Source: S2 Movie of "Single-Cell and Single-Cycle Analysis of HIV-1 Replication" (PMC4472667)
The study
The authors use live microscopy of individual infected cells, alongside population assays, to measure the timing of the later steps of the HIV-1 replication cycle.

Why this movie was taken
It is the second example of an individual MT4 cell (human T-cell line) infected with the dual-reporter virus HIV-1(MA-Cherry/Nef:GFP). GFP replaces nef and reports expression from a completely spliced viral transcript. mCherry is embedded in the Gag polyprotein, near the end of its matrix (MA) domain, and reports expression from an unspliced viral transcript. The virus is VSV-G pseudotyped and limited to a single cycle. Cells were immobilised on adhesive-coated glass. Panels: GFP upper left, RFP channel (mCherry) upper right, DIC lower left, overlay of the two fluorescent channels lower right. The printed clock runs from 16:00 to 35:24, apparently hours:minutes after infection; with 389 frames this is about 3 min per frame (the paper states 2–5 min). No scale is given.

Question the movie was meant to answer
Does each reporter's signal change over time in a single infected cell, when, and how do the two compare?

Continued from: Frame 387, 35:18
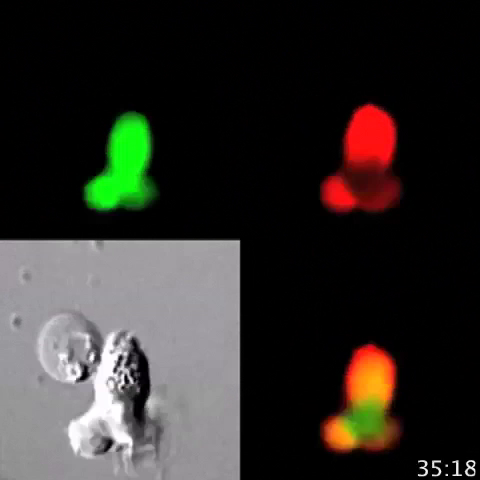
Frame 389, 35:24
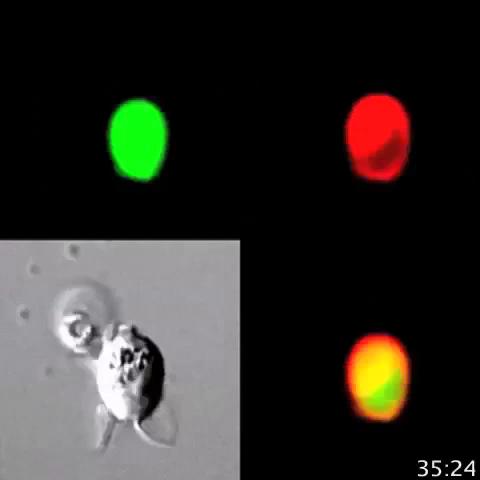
The infected MT4 cell withdraws both blunt lobes and rounds into a compact oval within six minutes, probably by actomyosin contraction. Their cytoplasm returns to the body, while a looped membrane and a narrow process remain at the former front without detectable GFP or Gag-mCherry. GFP becomes nearly uniform, as thickening predicts.

The Gag-poor, GFP-filled zone, probably nucleus, persists as a slanting wedge toward the former front, inside a Gag rim. Rounding therefore does not always hide it, as 34:54 suggested; viewing angle must matter too. Gag still extends slightly beyond GFP at the rear, leaving membrane association possible but unproven. The dark neighbour rolls but stays attached.

At the last frame, about 16 hours after GFP became clear and 13 and a half after Gag-mCherry became definite, the cell retains both proteins and keeps remodelling. Its whole-cell GFP is now about four times the early plateau of 20:10–25:00, a gain too large and lasting for shape to explain. Sustained late expression has not visibly lysed the cell, although display limits prevent exact synthesis rates.

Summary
The integrated HIV-1 provirus uses the MT4 cell's transcription, splicing and export machinery. From other work, completely spliced RNAs come first and encode Tat and Rev; Tat amplifies transcription, and Rev then exports the unspliced RNA that encodes Gag. Here both reporters are dark from 16:00 until GFP appears as a trace at 19:21. GFP is clear from 19:27–19:30, strong by 20:06 and then nearly level until about 24:30. Gag-mCherry is a trace at 21:24, definite by 21:48–21:54 and strong by 25:48. It fills the cytoplasm around a GFP-filled, Gag-poor zone, probably the nucleus.

From about 25:00 both products climb together for many hours. By 28:15 whole-cell GFP is almost twice its early plateau, and by the end about four times; Gag-mCherry nearly triples between 25:48 and 34:00. These late gains are minima, because much of the cell reaches the display limit after 28:30. Meanwhile the cell repeatedly spreads, polarises and rounds up, and minute-scale brightness changes mostly follow its thickness. The cell does not visibly lyse by 35:24.

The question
Both reporters change over time, in a clear order: the completely spliced product appears before the unspliced product. The lag is about two hours from trace to trace and almost two and a half hours from clear signal to clear signal. GFP then rises in two phases: a steep rise within about 45 minutes, a plateau of about four hours, and a second, slower climb alongside Gag. Gag-mCherry rises steadily from 22:00 and flattens only after about 34:00, where saturation hides any further gain. The switch therefore adds Gag without ending the completely spliced class.

Companion movies with exchanged tags (Gag carrying GFP, Nef replaced by mCherry) keep the order with lags of about two and three hours, so slow mCherry maturation does not explain it. The lag fits a Rev-dependent switch but does not prove it. Exact rates remain uncertain because faint signal is lost, bright signal saturates and GFP is probably long-lived; the companion cells show slower first rises, so the 45 minutes should not be generalised.

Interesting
First, Gag-mCherry extends beyond GFP, as a rim at 28:12 and at the rear at 35:24. In the exchanged-tag cells Gag again extends beyond the soluble reporter, so the mCherry channel alone does not create the rim; one of those cells gathers Gag in a bright focus at its tail, as expected from work on uropods (PMC2965768). Some Gag is probably at the plasma membrane here, but thin cytoplasm remains possible. Confidence is moderate. TIRF imaging with a membrane dye and non-myristoylated Gag would test it.

Second, pockets poor in both proteins come and go, from 23:54 onward. Most open as the cell spreads and its total GFP dips, which points to thinning; at 31:42 one matched a ring-bounded oval in DIC with hardly any loss of total GFP, which points to a vacuole. Confidence is moderate. Confocal stacks with fluid-phase and lysosomal dyes, including uninfected cells, would show their nature and whether infection matters.

Third, the cell remains vigorously motile for about 16 hours after GFP appears. Nef inhibits migration of other T cells (PMC4594015), so replacing nef with GFP may help preserve motility. This is speculative. Tracking matched cells infected with Nef-positive or Nef-negative virus, or uninfected, would test it.

